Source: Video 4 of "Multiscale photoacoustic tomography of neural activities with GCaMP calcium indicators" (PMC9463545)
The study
The authors test whether photoacoustic imaging (laser light is absorbed and detected as ultrasound) can record neural activity in flies and mice expressing the calcium indicator GCaMP.

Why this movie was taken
It is a cross-sectional view of the antennal lobe region of a living Drosophila brain, cuticle removed, with GCaMP5G in cholinergic neurons. The odor is ethyl acetate, delivered to the antennae. Excitation is at 488 nm; GCaMP absorbs more light when calcium rises. Left panel: x-z section, depth 0 to 270 µm downward. Gray is normalised photoacoustic amplitude (structure); colour is fractional change in amplitude, 0 to 50% (blue low, red high). Right panel: fractional change against time; the area it is taken from is not stated. A dashed yellow box on the plot probably marks the odor period (not confirmed). Labels give the stimulus state. The printed clock runs from 0 to 50 s; the paper gives a volume rate of 1 Hz for this type of recording.

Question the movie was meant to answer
Does the photoacoustic signal change around odor delivery, and if so when, at which depths and by how much?

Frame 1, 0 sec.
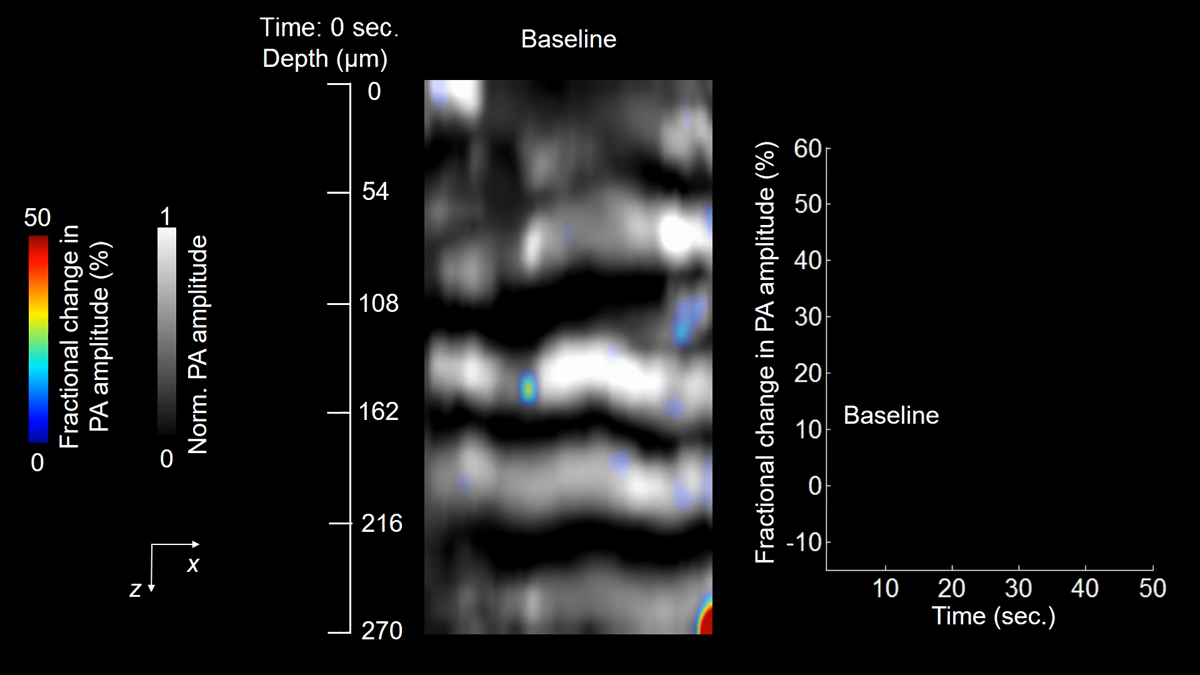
The fly's antennal lobe is resting before odor delivery, its cholinergic neurons carrying GCaMP5G. Cholinergic cells here include the olfactory receptor neurons, whose axons arrive from the antennae, and most of the projection neurons they excite within glomeruli, which relay odor information to the mushroom body and lateral horn. In other work, ethyl acetate strongly activates a subset of receptor types. Their spikes open presynaptic calcium channels and release acetylcholine, which depolarises projection neurons, while largely GABAergic local neurons, probably unlabelled here, restrain the output. Calcium-bound GCaMP absorbs more 488 nm light, so activity should strengthen the photoacoustic signal. The experiment asks whether that rise can be detected, and at what depths.

At baseline, the tissue absorbs in wavy bands down to about 270 µm, but their regular spacing may partly reflect ultrasound detection, so I would not read them as anatomical layers. Most of the section shows no marked change. Small patches stand out near 120 and 150 µm, the latter at roughly 25%, and one at the deepest edge reaches the 50% ceiling. None can be odor-evoked. They could be spontaneous firing, which these neurons are known to show, but several lie where signal is weak and noise inflates fractional change. The trace is still empty.

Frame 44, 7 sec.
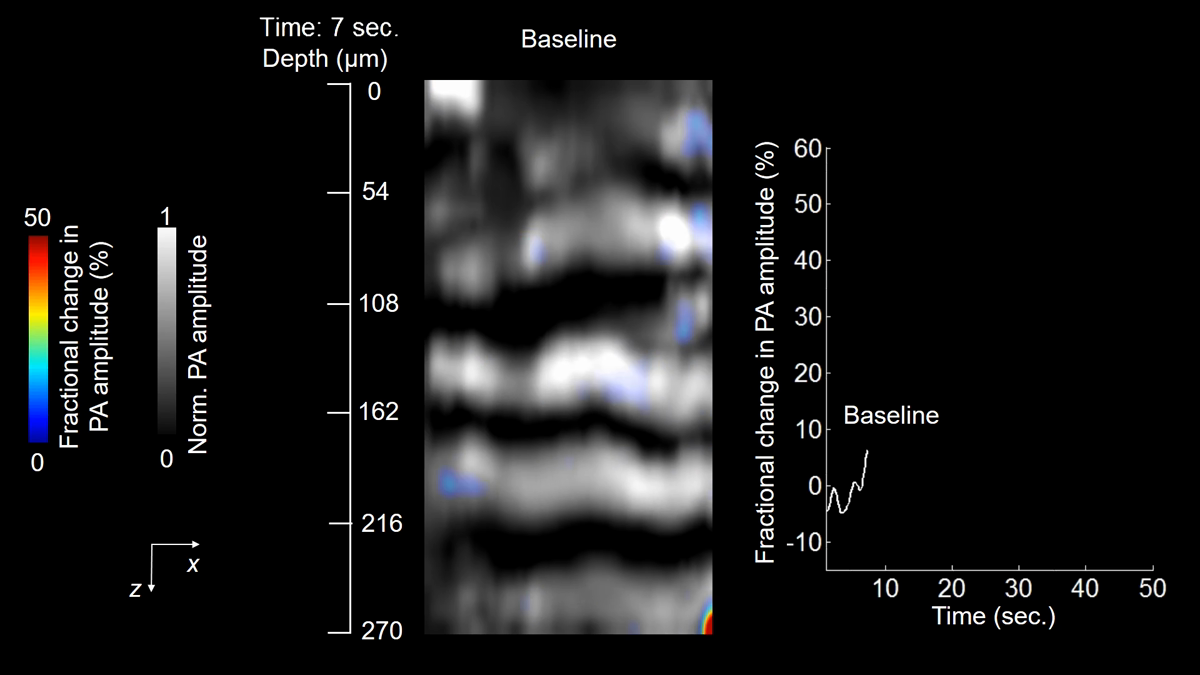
The antennal lobe is still without odor, and its cholinergic neurons show no coordinated, lasting calcium rise. Local signals come and go instead: the patch near 150 µm fades within about 2 seconds, and a spot near 190 µm at the lateral edge appears at 4 seconds already near 45-50%, weakens to about 30% by 5 and is gone by 6-7. That brief course would fit a spontaneous burst, with calcium entering and then being cleared as GCaMP5G releases it. However, 1 Hz sampling hardly resolves such an event, and brain movement or edge noise could mimic it. The deepest edge patch vanishes and returns, which favours noise or motion there over steady firing.

The trace wavers between about -5% and 0, then climbs to roughly +6%, while faint change spreads through the strongly absorbing tissue near 150 µm. Because the label still reads baseline, this late climb is probably spontaneous activity or drift, and an odor response will have to exceed it clearly.

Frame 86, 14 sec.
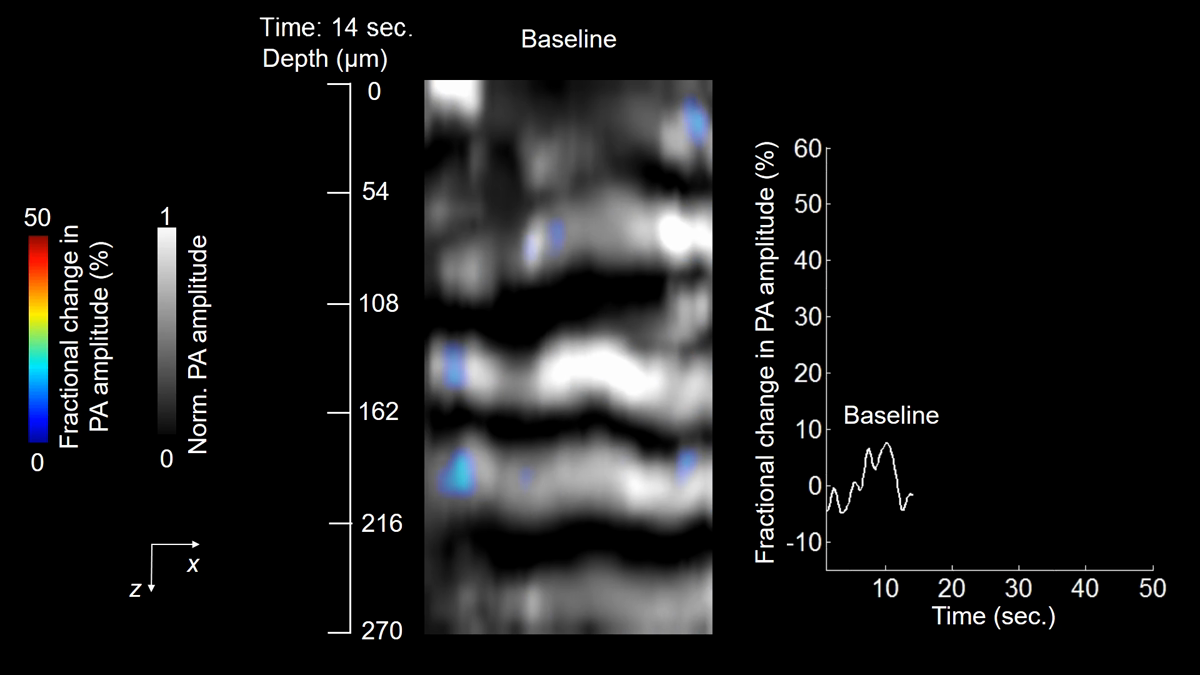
The antennal lobe is still unstimulated, and the climb I noted at 7 seconds has reversed, so steady drift now looks unlikely. The trace reaches about +7.5% near 10 seconds, falls to about -4% by 13 and recovers to about -2%. Faint change in the strongly absorbing tissue near 140-150 µm spreads by 9 seconds and is gone by 12, roughly in step.

This could be a spell of spontaneous firing in cholinergic axons and projection neurons, with calcium pumped out afterwards. A rise lasting several seconds would need sustained firing, because GCaMP5G generally releases calcium faster than that. Slow brain movement is an alternative, whereas a laser fluctuation should affect the whole section.

Two patches at one lateral side, near 140 and 190 µm, outlast the trace's peak, the deeper one varying up to roughly 25%. The trace therefore probably samples other tissue. An odor response must exceed this swing of about 12 percentage points.

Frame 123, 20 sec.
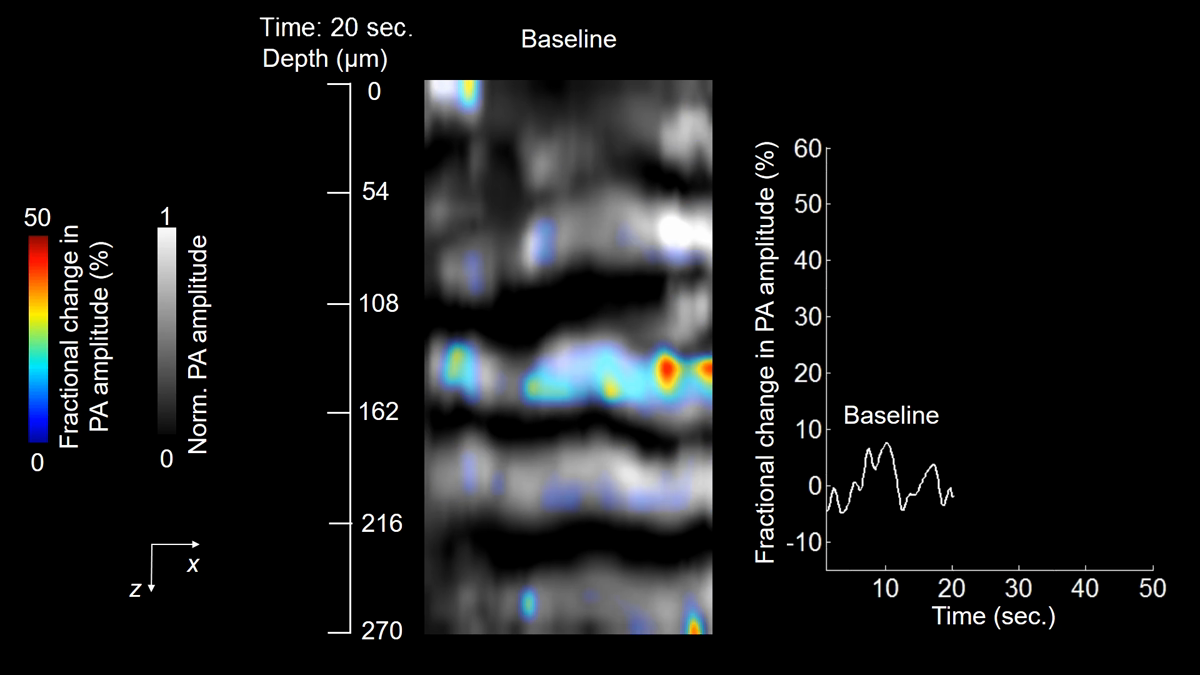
Cholinergic neurites about 130-155 µm deep have probably begun a broad calcium rise, the first coordinated signal in this recording. The preceding section, one second earlier, showed almost no increase in most of this strongly absorbing tissue; now roughly 10-25% change spans much of it, with two spots near 40-45%. Strong baseline absorption makes noise a weaker explanation than for the edge patches, which still flicker.

Onset within about one second would fit many receptor axons and projection neurons firing together, their calcium channels loading GCaMP. The label still reads baseline, but the timing needs care: neighbouring sections resemble each other as if each blended about two one-second volumes, and the volume view of the same recording shows no rise at this depth yet. The section may therefore already include the start of the next second, so odor arriving just then is possible, as are synchronous spontaneous firing and brain movement. Fainter change near 200 µm could be deeper neurites or an ultrasound echo of the stronger response.

The trace peaks near +4% at 17 seconds, falls to about -3% and ends near -2%, missing this rise. During baseline it followed this depth best about one second late, so it probably trails the map on the display and need not sample other tissue.

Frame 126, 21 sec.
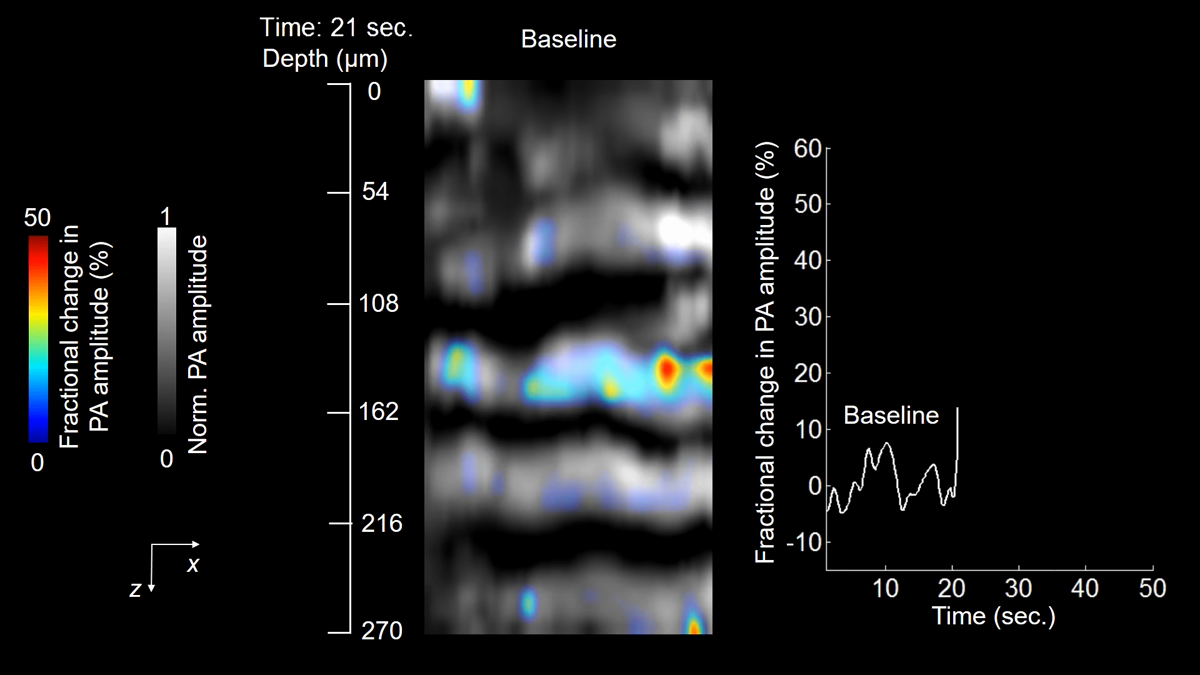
Cholinergic neurons in the antennal lobe are now probably loading with calcium faster than they can clear it: the trace jumps from about -2% to +14%, passing the earlier +7.5% peak and still climbing. The curve is drawn smoothly through one-second samples, so its sub-second steepness is not resolved, but a rise within about a second would fit many receptor axons and projection neurons starting to fire together. In other recordings, projection-neuron calcium rises faster than receptor-axon calcium (PMC6581506), because fresh receptor synapses release much transmitter before depression and inhibition set in.

The section itself is unchanged, even in its flickering edge patches, so it probably shows the same volume as at 20 seconds and cannot tell us whether the response at 125-155 µm persists. The trace now follows the map's rise after about a second, the lag already seen at baseline, which supports its sampling tissue at this depth.

The label still reads baseline. Odor arriving just before the label changes is now more plausible, but a sudden brain movement is not excluded.

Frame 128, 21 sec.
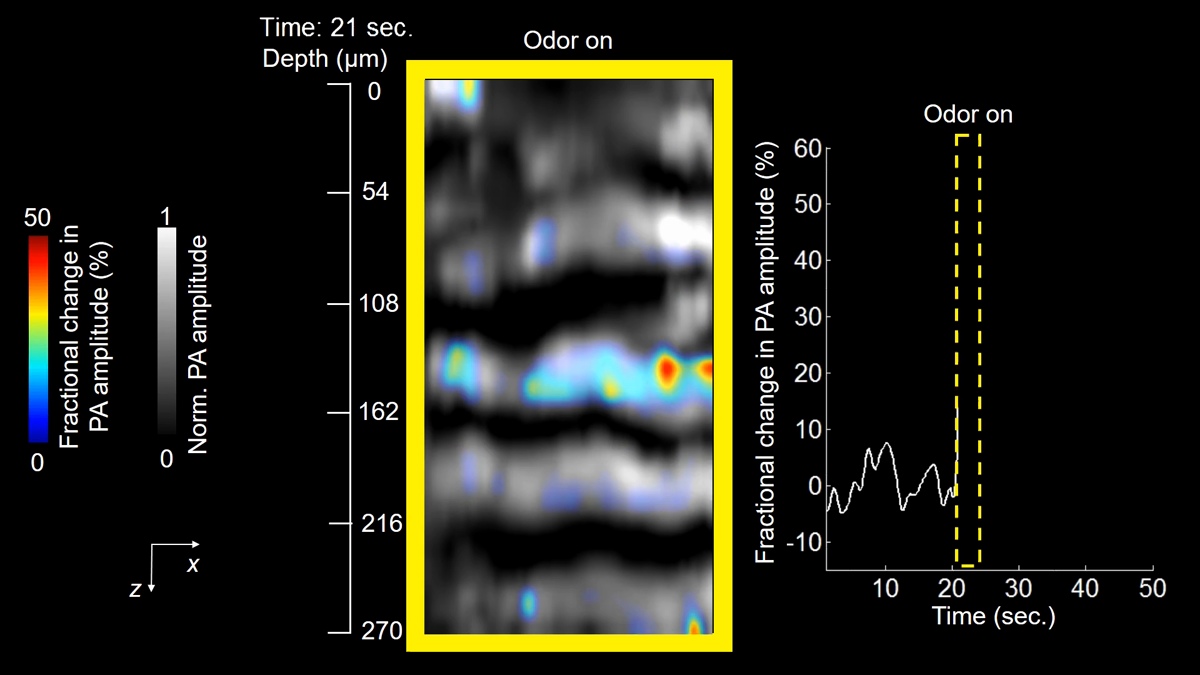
The antennal lobe is now formally in its odor period, and the calcium rise I described at 20-21 seconds is probably the start of its response to ethyl acetate. The label has switched to odor on, and the box on the plot, now very likely the odor period, runs from about 20.7 to 24 seconds, so its start coincides with the trace's steep climb. This weakens spontaneous firing as the explanation, although movement caused by the odor puff could share this timing.

The neurons show no new change: the section, including the 125-155 µm response, is the same as before, and the trace has not visibly advanced. The map's rise appeared slightly before the label. Receptor neurons cannot anticipate odor, but at 1 Hz, with probable interpolation between volumes, a sub-second lead is not meaningful. Whether projection neurons sustain their firing or adapt must come from the next few seconds.

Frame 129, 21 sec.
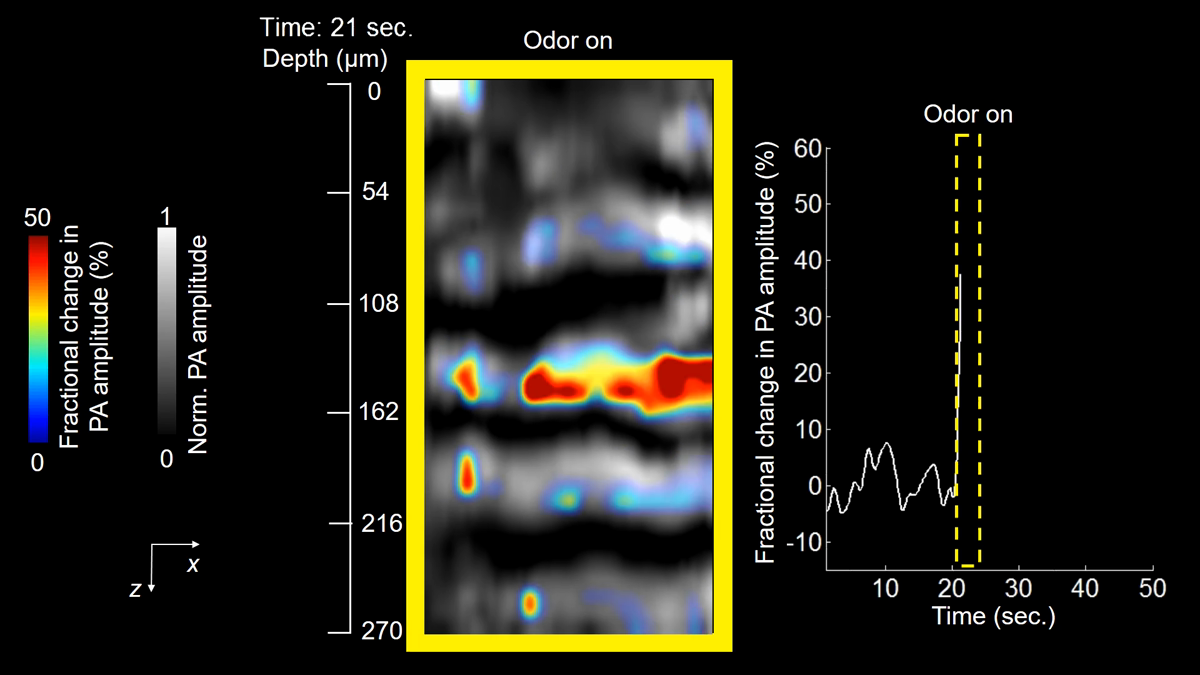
Cholinergic neurites about 125-160 µm deep are responding strongly, almost certainly to ethyl acetate, with calcium entering much faster than it is cleared. Most of the tissue that showed 15-25% now shows 30-50%, and the trace leaps to about +38%, five times its largest baseline peak. Map and trace now rise together, so the trace probably samples this depth.

The rise is uneven: several foci reach the display ceiling, including the spots that led at 20 seconds, while tissue between them stays near 30%. These may be glomeruli whose receptor axons bind ethyl acetate well and drive their projection neurons hardest, though the section cannot identify them.

Weaker gains, about 10-25%, near 80 and 200 µm flank the response almost symmetrically, which favours ultrasound echoes over separate neurites. The spot near 190 µm reaches about 45%, but it flickered before odor. Puff-driven movement remains possible, since the map cannot show the decreases it should also cause.

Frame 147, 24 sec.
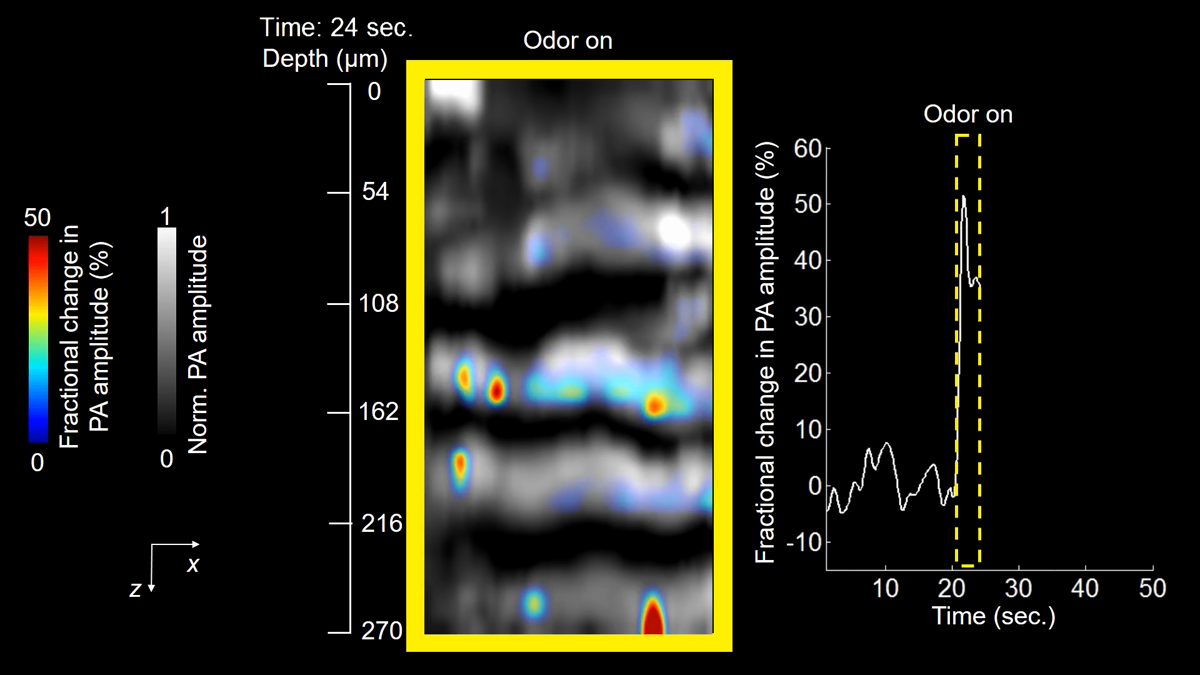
The responding neurites pass their calcium peak about one second after odor onset, and clearance then outpaces entry although the odor is still labelled on. The trace tops out near +51% at about 22 seconds, sags to +35% by 23 and then holds near +36%. This rests on a few one-second samples, but the drop exceeds the baseline's scatter of about 3.4%. In other recordings receptor-axon calcium stays sustained while projection-neuron calcium adapts, probably through depression of receptor synapses (PMC6581506), and GABA receptors on receptor axons shorten their output (PMC4994068). That adaptation is mostly slower than this, so here a brief projection-neuron peak over sustained receptor-axon calcium is a guess; the label covers both.

Tissue at 125-160 µm stays at 30-50% until 23 seconds, then mostly falls to 10-25% by 24, with one focus near 40%. The volume view of the same recording still shows this depth strongly active at 24 seconds, so the section, which seems to blend neighbouring volumes, probably already includes some recovery. Its fall need not mean that the odor response ended early.

The 200 µm signal strengthened laterally by 23 seconds without a matching gain at 80 µm, weakening my echo reading, although it then faded with the main response.

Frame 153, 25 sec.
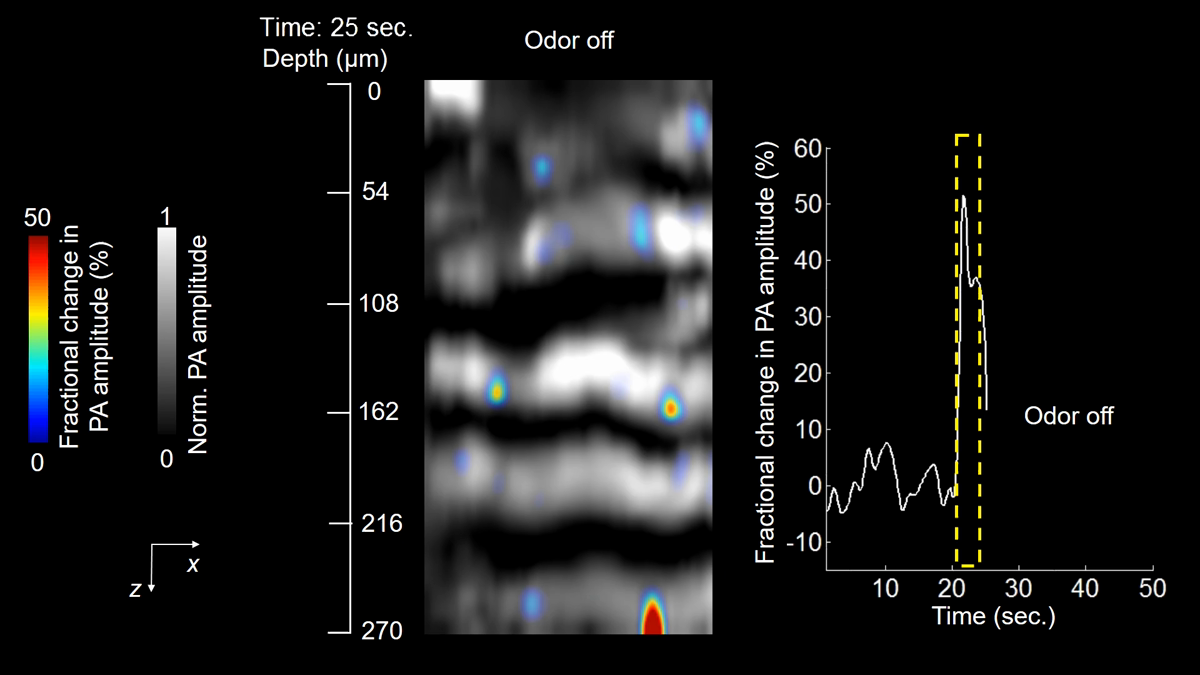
The responding neurites are clearing calcium as the ethyl acetate pulse ends. The trace leaves its plateau near +36% at about 24 seconds, where the odor box closes, and reaches about +13% by 25. This close timing supports my view that odor-driven activity sustained the plateau. Once receptor drive stops, pumps and exchangers can remove calcium while GCaMP5G releases it; purified GCaMP5G loses half its signal in about 0.3 seconds (PMC3586699), so losing over half in about a second probably reflects calcium clearance and 1 Hz sampling more than the indicator. Puff-driven movement would also end here, so it is not excluded.

Most tissue at 125-160 µm now shows no increase, and the 200 µm signal is nearly gone. Two foci at the lower border remain near 30-40%, from lingering calcium or firing, or from noise where absorption is weaker. The deepest edge patch persists unchanged, so it does not follow the odor.

The map reaches rest while the trace is still falling, so it again runs about a second ahead. The same lead at onset and offset points to a fixed display offset, not to a difference in how tissues recover.

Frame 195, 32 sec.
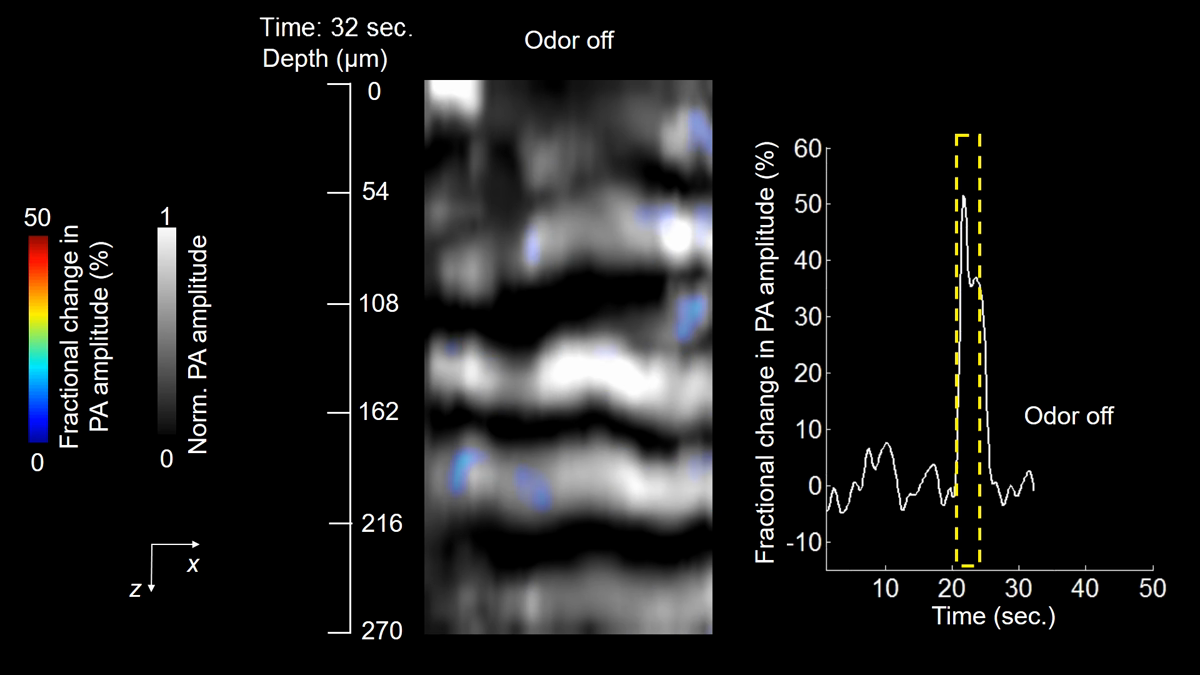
The responding neurites have cleared their odor-evoked calcium, and the antennal lobe is back at its resting level. The trace falls from +13% to about 0 by 26 seconds, roughly two seconds after the odor box closes, then wavers between about -4% and +3%, inside the baseline range. Receptor drive and projection-neuron firing have therefore probably stopped together, without a detectable afterdischarge or second response to odor removal. In other recordings some projection neurons are inhibited after odor, but these dips are too small to show that.

Full recovery argues against bleaching or lasting tissue displacement, though a brief puff-driven movement would also reverse.

The broad response at 125-160 µm does not return. One lower-border focus is gone by 26 seconds; the other fades, and a spot near 145 µm on its side lasts from 27 to 28 seconds. Similar patches flicker at other depths, so noise or sparse spontaneous firing explains them better than lingering odor calcium.

